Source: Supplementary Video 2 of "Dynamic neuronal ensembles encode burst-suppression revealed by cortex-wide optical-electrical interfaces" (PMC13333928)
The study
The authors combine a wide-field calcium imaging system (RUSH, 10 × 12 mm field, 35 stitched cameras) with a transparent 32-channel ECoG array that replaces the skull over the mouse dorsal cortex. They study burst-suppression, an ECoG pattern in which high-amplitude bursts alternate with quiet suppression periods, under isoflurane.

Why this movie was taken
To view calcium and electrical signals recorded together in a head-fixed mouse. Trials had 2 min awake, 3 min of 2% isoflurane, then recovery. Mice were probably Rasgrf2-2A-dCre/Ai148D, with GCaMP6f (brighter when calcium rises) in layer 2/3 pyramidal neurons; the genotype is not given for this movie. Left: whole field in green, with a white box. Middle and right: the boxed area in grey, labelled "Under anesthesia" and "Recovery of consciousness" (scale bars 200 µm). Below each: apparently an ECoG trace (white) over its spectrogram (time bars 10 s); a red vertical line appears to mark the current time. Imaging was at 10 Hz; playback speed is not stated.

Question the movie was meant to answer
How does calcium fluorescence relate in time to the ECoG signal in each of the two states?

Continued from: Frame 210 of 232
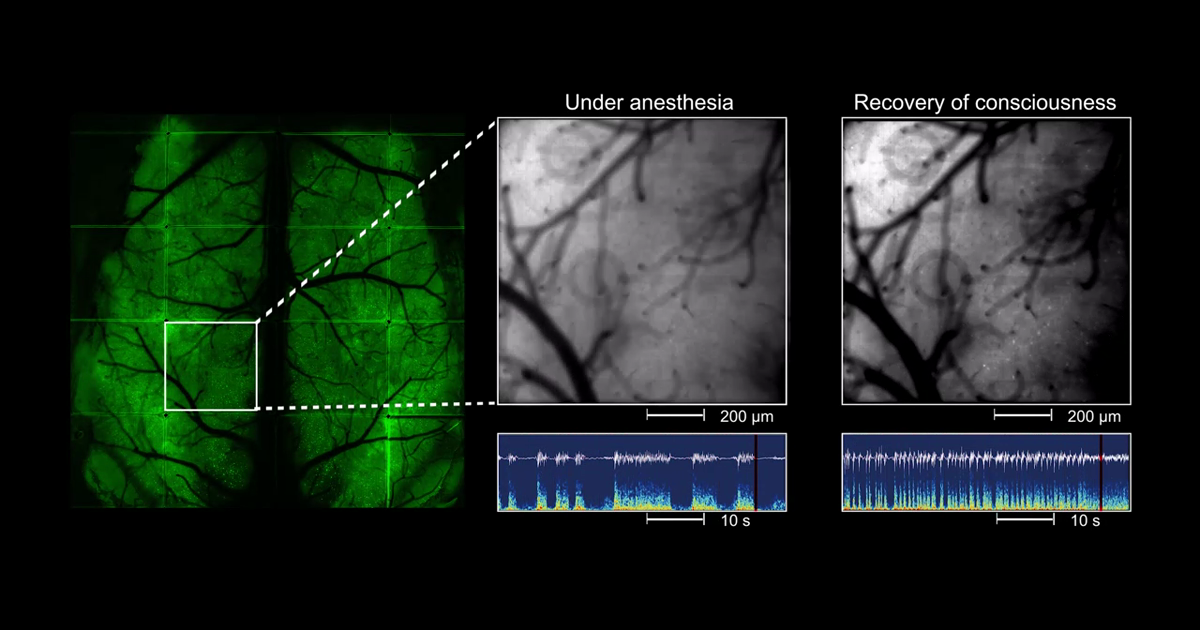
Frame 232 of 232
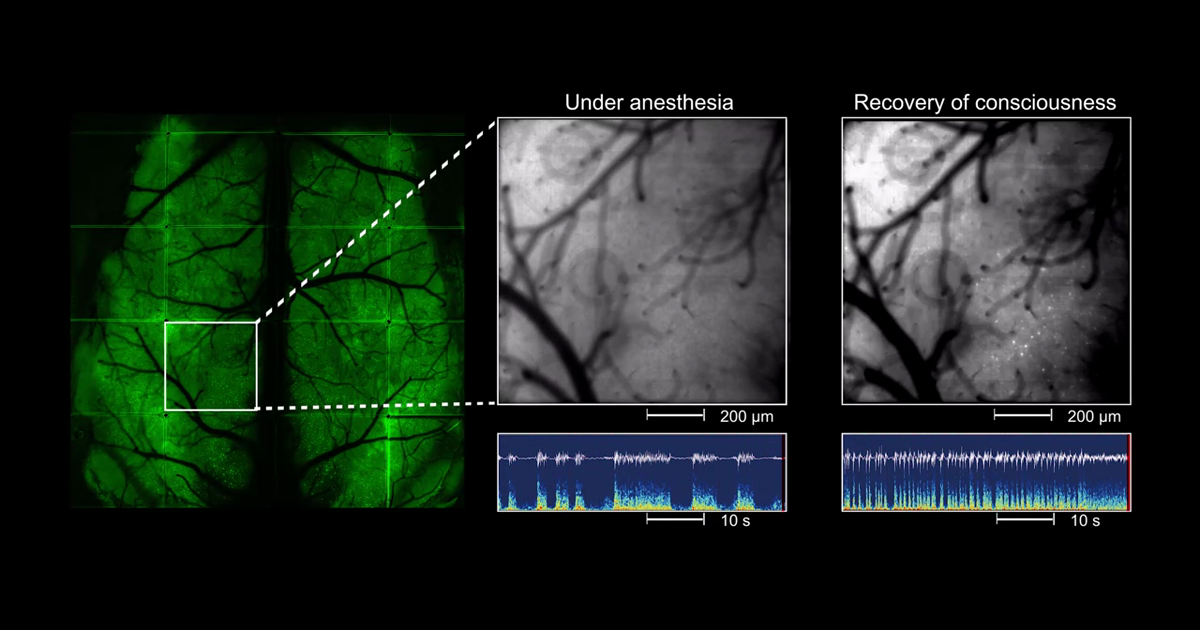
The recovering layer 2/3 network keeps firing in repeated surges on a raised level of calcium while its ECoG stays small and continuous. For nearly 5 s the patch never returns to the dim level it reached between earlier flashes. On top of that, posterior and medial points, probably somata, surge repeatedly, the three clearest about 1.6 s apart, partly fading in between; the diffuse glow changes less, but reaches a level at least as high as in any earlier flash. One posterior group returns each time, while other points, including those especially bright in the second of these surges, vary. I should therefore correct the last note: scattered firing alone cannot explain this, because many cells rise and fall together. Probably partial, loosely timed groups are active, with synaptic currents too dispersed to sum into large deflections.

The anaesthetised cortex stays in suppression, its patch dim and nearly free of bright points, so the seventh burst's shutdown lasted. A faint slow ECoG swell near the end brings no clear brightening. Across the movie, most bursts carry superficial calcium with variable delay, whereas in recovery calcium follows the large deflections by about 0.4 s and that tie weakens once the ECoG becomes small.

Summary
Layer 2/3 pyramidal neurons excite one another; firing admits calcium and brightens GCaMP6f, while the ECoG sums synaptic currents. Times are cursor times, about 50 s in all. Under isoflurane, the cortex alternated between suppression and seven bursts. After the first three (about 2-3 s, 7-9 s and 10-12 s), calcium rose only as the ECoG flattened; the short fourth (about 13-15 s) brought no rise. The longest burst, the fifth (about 20-30 s), raised calcium promptly, with waxing and waning inside it, before calcium drained in suppression. The sixth (about 34-38 s) recruited superficial cells about 1.1 s late; the seventh (about 42-44 s) did so promptly. Both then shut down abruptly, and the patch ended dim. In recovery, calcium instead rose in repeated flashes of varying size, commonly 0.6 to 1 s apart, trailing ECoG deflections or runs of them by about 0.4 s. From about 42 s the ECoG became small and continuous, yet calcium settled at a raised level and groups of cells kept surging.

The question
Partly answered. In recovery, calcium follows the ECoG closely: patch brightness tracks ECoG spectral power with a delay of about 0.4 s (correlation about 0.6, against under 0.2 expected by chance), and quiet moments precede its falls (frames 83, 112, 136, 153). Flash size is graded, larger after stronger or longer runs. The tie weakens once the ECoG becomes small (frame 232). Under isoflurane, calcium accompanies six of seven bursts and is low in most suppression: compare frame 83 (suppression, dim) with frame 118 (long burst, points bright). But the timing has no single lag: calcium starts as the first three bursts end (frames 16, 43, 60), at onset of the fifth and seventh (frames 94, 195), and about 1.1 s into the sixth (frame 164). The steadier lag in recovery could include a fixed display offset. Exact lags need raw fluorescence traces and verified alignment; blood absorption, encoding and display scaling also limit the reading.

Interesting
First, the lag is steady in recovery but ranges from about zero to over 2 s under isoflurane. The two prompt bursts follow a faint, slow ECoG swell that is not evident before the late ones, so weak activity may prepare superficial cells. But rat bursts cross cortex in about 100 ms (PMC7835516), and another recording from this study shows calcium rising within a few tenths of a second of burst onset, so misalignment here is a serious alternative. Confidence is low. Laminar electrodes with simultaneous imaging, hardware time stamps and more bursts would test it.

Second, a posterior group of points, probably somata, brightens repeatedly in recovery and at similar sites under isoflurane, while others vary. It could be a readily recruited core, or merely well labelled or in focus. Confidence is moderate that sites recur, low on the cause. Motion-corrected cell traces, compared with shuffled data and baseline brightness, would help.

Third, late in recovery, calcium stays raised and cells surge about every 1.6 s without large ECoG deflections. Local assemblies may fire while currents cancel across cortex. Confidence is moderate on the surges, low on the mechanism, with only three clear cycles seen. Longer recordings with the nearest ECoG channel, haemoglobin-corrected imaging and movement tracking would test this.

